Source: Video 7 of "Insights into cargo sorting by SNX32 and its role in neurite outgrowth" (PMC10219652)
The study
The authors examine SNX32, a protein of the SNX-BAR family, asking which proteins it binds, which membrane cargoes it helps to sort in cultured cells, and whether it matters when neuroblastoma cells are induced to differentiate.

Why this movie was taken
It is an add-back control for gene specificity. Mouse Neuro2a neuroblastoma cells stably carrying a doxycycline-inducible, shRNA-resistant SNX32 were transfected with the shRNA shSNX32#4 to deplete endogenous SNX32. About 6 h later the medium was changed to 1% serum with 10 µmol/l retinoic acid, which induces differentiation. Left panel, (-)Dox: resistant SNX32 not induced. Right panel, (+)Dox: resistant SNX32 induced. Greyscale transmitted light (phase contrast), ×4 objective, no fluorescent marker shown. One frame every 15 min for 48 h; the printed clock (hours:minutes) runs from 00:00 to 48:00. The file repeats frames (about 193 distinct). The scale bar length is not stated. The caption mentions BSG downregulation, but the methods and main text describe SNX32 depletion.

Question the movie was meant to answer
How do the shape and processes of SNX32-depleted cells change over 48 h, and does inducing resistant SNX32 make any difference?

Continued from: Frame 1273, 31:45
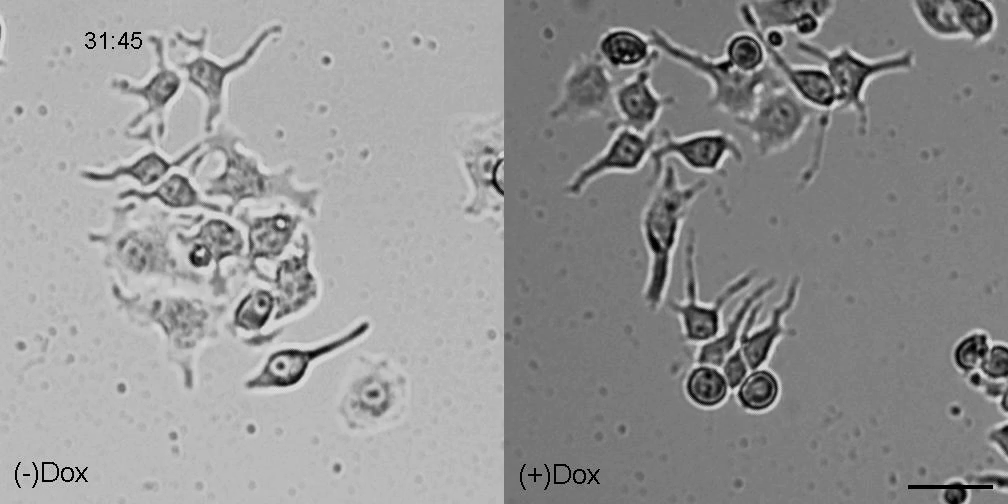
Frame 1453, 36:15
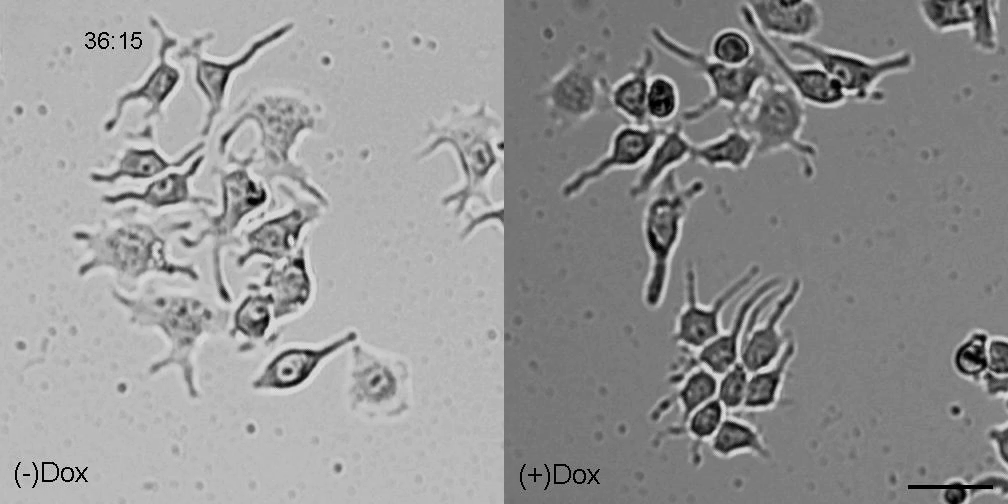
Cell death now joins division and outgrowth with Dox. The rounded upper-cluster cell that had migrated away without dividing darkens by 32:30, then raises a clear blister over a shrunken, granular body at 32:45–33:30. By 35:00 it is a dense, inert-looking remnant resting against a neighbour, and the process it had stretched has broken away. This is probably apoptosis followed by membrane failure, though no death marker is present.

Elsewhere with Dox, the two lower rounded cells are four small bodies by 32:30, confirming mitosis. From 33:00 the daughters send out thin, partly beaded processes, which lengthen and then disappear, one by 35:30 and another by 36:15. These tips probably failed to gain stable adhesion or microtubules, while the stouter upward processes of their neighbours persist. Another upper cell rounds by 33:45, divides by 34:45 and re-spreads.

Without Dox, the cell beside the dense body moves its soma upward while its lower tip stays anchored, so its long process forms mainly by translocation. The dense body travels with that soma and changes texture, which reopens uptake, though attachment would also explain it. A flat neighbour crawls away on a broad lamella, leaving curved strands. Long processes exist in both conditions, so rescue remains unproven.

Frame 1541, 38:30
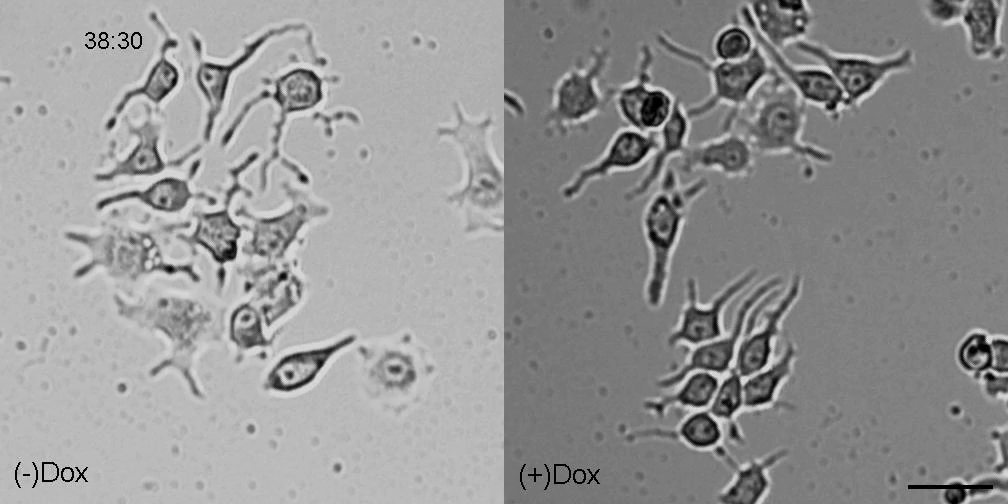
Long processes without Dox are again made largely by body movement and contraction. The flat cell that had been crawling away pulls in its broad lamella between 38:00 and 38:30, becoming a compact polygon with long, branched, partly beaded arms. Actomyosin probably contracted while adhesions held the arms; mitotic entry is possible, but no plate is visible. The cell carrying the dense body reverses toward its anchored lower tip by 37:00, shortening that process and drawing out one above. The body crosses the soma to the opposite edge, staying with the cell, but surface attachment and uptake both still fit.

With Dox, two lower cells compact against each other by 37:00 without increasing in number. One then crawls away, while the other grows a thin sideways process from about 37:30 with little soma movement, consistent with tip extension. Stouter neighbouring processes persist. The dead cell's remnant, until now beside its neighbour, comes to overlap that neighbour from 38:00, which may be the start of engulfment. A dense body carried by a living cell is thus not specific to depletion, and the -Dox one may likewise be a corpse. Rescue remains unproven.

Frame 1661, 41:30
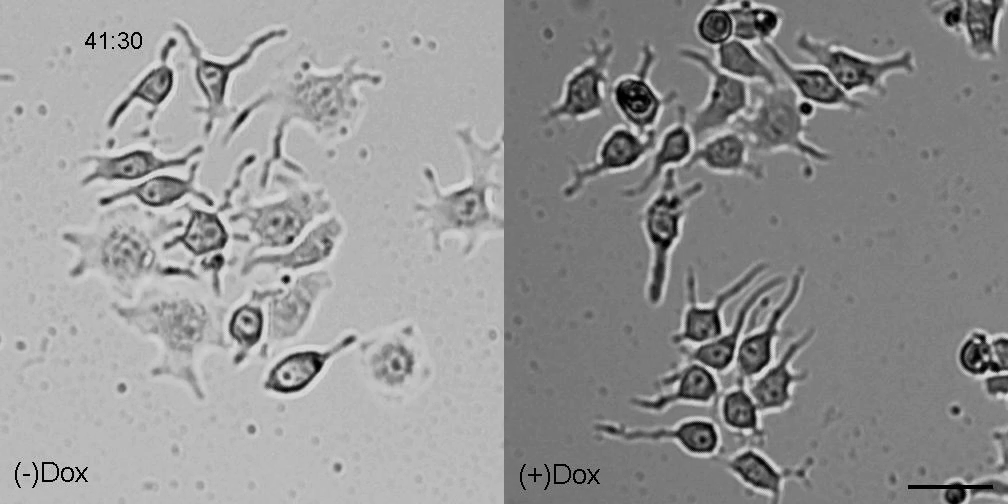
Contraction and mitosis again prove separable, because the -Dox cell that had compacted onto branched arms stays compact until 41:00, then flattens by 41:30 without dividing. Its soma probably relaxed actomyosin tension and re-spread, while the arms stay behind, partly as anchored remnants. Below it, a ragged flat cell does divide: it is spherical by 38:45–39:00, pinches and blebs violently at 39:30–39:45, and is two daughters by 40:00. This repeats the bleb-and-recover division seen in this group at 16:00, so it is cytokinesis, not death. Both daughters flatten broadly within about 1.5 h, rebuilding lamellae rather than long neurites.

The dense body sits outside the soma from 39:00, beside its lower strand, which favours surface attachment over the uptake I had reopened.

With Dox, the lower cell's sideways process lengthens mostly by 40:00 and then holds while the soma moves little, supporting tip growth stabilised by microtubules or adhesion. An upper-cluster cell divides by 40:00, and its daughters re-spread, at least one elongating. The dead remnant lies within its neighbour's outline at 39:00–41:00, as if wrapped, though overlap alone would look similar. Most other processes persist. Steadier outgrowth with Dox fits rescue, but the unmatched start still limits it.

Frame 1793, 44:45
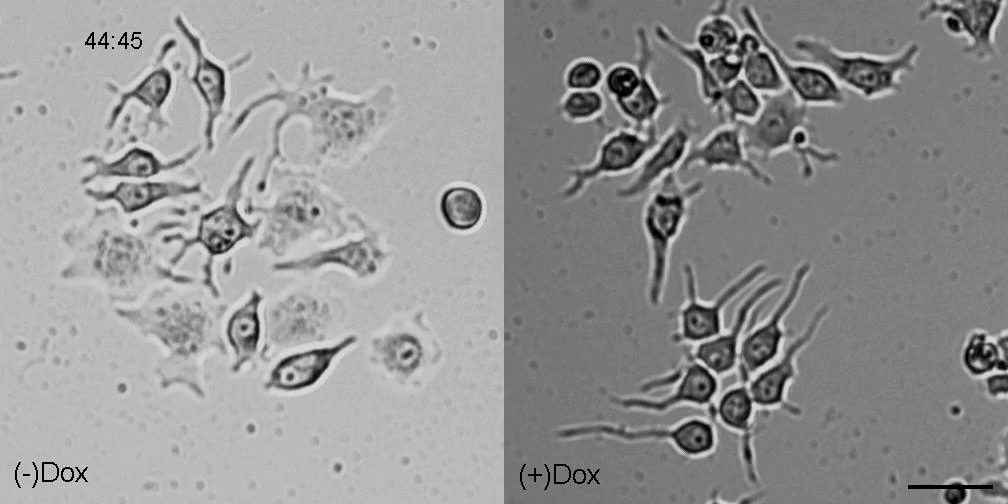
Tip-driven outgrowth is now most coordinated with Dox. In the lower group, the sideways process resumes lengthening after its pause, a neighbour grows a new downward process from about 42:30, and another extends its upward one. Their somata end almost where they began, so tips probably advanced as microtubules and delivered membrane consolidated the shafts. Division still competes: an angular upper cell is spherical at 44:00 and two compact daughters by 44:45. So does damage: a cell of the upper cluster that had stayed round and undivided for many hours swells and turns pale with a few dark granules by 44:45, probably dying, while a neighbour carries a large clear vacuole.

Without Dox, adhesion and contractility still dominate. The upper flat cell contracts onto its arms by 42:30, then re-spreads and crawls off on a broad lamella by 44:45. An elongated cell's soma moves away, drawing out a tail whose tip also retracts. The isolated multi-armed cell rounds by 44:15, probably entering mitosis, though no plate is visible.

The dense body moves within the re-spread cell's outline and becomes several dark granules by 44:45, so my preference for surface attachment weakens; uptake and breakdown now look likelier. The Dox contrast fits rescue, but the unmatched start remains.

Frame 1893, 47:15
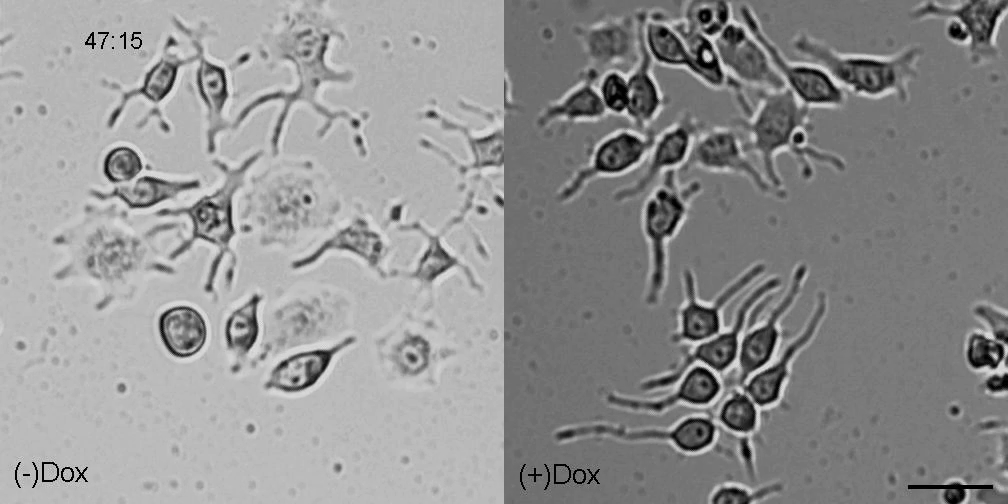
Without Dox, mitosis and contraction still remake shape, but arms return quickly. The isolated cell's rounding was mitosis: it is two cells by 45:00, and both daughters carry several arms by 45:30. They then move apart with thin, partly beaded strands between them. Half an hour suggests actin protrusion and re-use of adhesive traces rather than newly assembled neurites. The crawling upper cell contracts by 45:30, and its soma reverses toward its anchored arms, then travels upward. The branches on its former lamella's side are therefore largely retraction remnants. A small spindle cell rounds by 46:45 and shows a dark bar at 47:00, most likely its metaphase plate. A large flat cell, a daughter of the 26:30 division, is a sphere by 47:15, probably also entering mitosis.

With Dox, the lower group's somata and long processes barely move, implying shafts stabilised by microtubules and adhesions. The recent upper daughters re-spread, one flat and one with only short projections. The swollen upper-cluster cell is a pale ghost with dark granules by 46:30, which supports its death. Thus Dox-treated daughters do not regrow faster; the contrast is steadier, simpler processes in the lower group, which fits rescue without proving it.

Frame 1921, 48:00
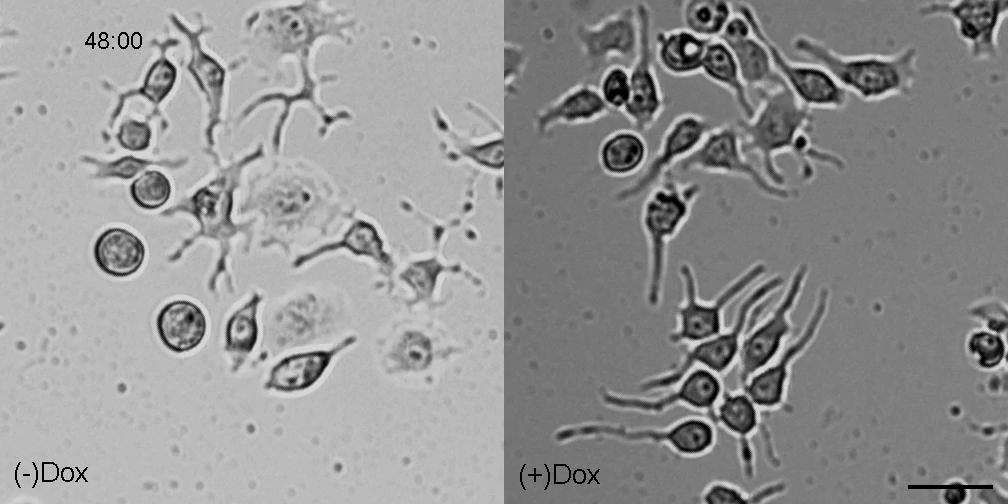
Cells in both conditions are still cycling at 48 h, so differentiation remains incomplete. Without Dox, the small cell with the plate is two bodies by 47:30, its lineage's third division in the movie. The upper daughter becomes angular by 47:45, while the lower probably flattens into a spindle with thin arms as the adjoining elongated cell rounds up; their contact makes that assignment uncertain. The ragged flat cell becomes a sphere between 47:45 and 48:00, probably by mitotic adhesion loss and cortical contraction. The larger sphere remains undivided.

With Dox, an upper cell likewise rounds and loses its process in the last 15 minutes, again probably entering mitosis. The lower group's long processes hold, consistent with stable microtubules and adhesion.

Over 48 h, the lower Dox-treated group ends with simple, lasting, tip-driven processes, but the upper cluster with Dox mixes spindles, flat, vacuolated and dying cells. Without Dox, cells more often spread, branch and shuttle, although several carry long arms. This partly fits SNX32 rescue, but unmatched starting cells, one field per condition and unseen protein levels leave the cause unproven.

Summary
Neuro2a cells build neurites by balancing adhesion, actomyosin tension and tip growth, and mitosis repeatedly interrupts this. Both conditions first spread and divided (00:15–04:45), so retinoic acid and low serum had not stopped the cycle, and some cells polarised by about 07:30. Without Dox, much process length came from somata moving away from anchored tips, and it was lost when they reversed (07:30–23:00). With Dox, a quartet cell's tip advanced about one soma width while its soma stayed put (12:15–15:00), although somata also slid in the upper cluster by 23:00. Between 25:00 and 31:45, mitotic cells in both panels lost their processes, and daughters in both rebuilt arms. With Dox, one rounded cell died at about 32:45 and another probably by 46:30. By 36:15 long processes existed in both. From 38:30 the lower Dox-treated group mainly lengthened and held simple processes, while cells without Dox spread, contracted and left branched arms. Cells in both were still rounding or dividing at 48:00; one lineage without Dox divided at 03:00, 29:15 and 47:30. Microtubule consolidation and membrane delivery probably support the lasting shafts, but neither is visible.

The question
The movie answers partly. Without Dox, cells still extend processes, but many flatten, branch, contract or shuttle their somata. At 48:00 several are round or broadly flat, although others carry long arms. With Dox, the lower group goes from compact cells at 00:00 and 04:45, through short processes at 23:00, to several long, simple ones at 36:15 and 48:00. This fits rescue by resistant SNX32. However, depletion does not abolish outgrowth, the upper Dox-treated cluster shows no such clear gain, and the Dox panel already had a process-bearing cell at 00:00. Continued cycling is not a sign of depletion, because in the authors' companion movie cells with a non-targeting shRNA also multiply through 48 h. With one field each, unseen SNX32 levels, no non-targeting control and no Dox-only control in this movie, gene specificity cannot be established here.

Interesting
1. Mitosis erases processes, yet daughters can regrow arms within about half an hour (without Dox, 29:15–30:15 and 45:00–45:30; with Dox, 26:30–27:00). Elsewhere, retraction fibres guide daughters back into the mother's footprint (PMC7614879). The resetting is clear, the mechanism a guess; image tubulin and paxillin, or erase substrate traces before division.

2. A cell without Dox with paired nuclei divided in two by 10:30, and its descendants include the flattest cells. They round into mitotic spheres about 50 units wide against about 40 for smaller neighbours, or roughly twice the volume if spherical. Ploidy, rather than SNX32 loss, might favour flattening. I am fairly sure of the lineage, unsure of the link; follow labelled chromatin and compare shapes at matched ploidy.

3. Large vacuoles appear, fragment and shrink without Dox (00:00–02:30, 10:30–18:00), and a Dox-treated cell carries one from about 44:00 to 48:00. They may be macropinosomes or swollen endosomes, but depletion need not cause them. Confidence is low; use fluorescent dextran with Rab5 and LAMP1 markers, and score them against SNX32 level.

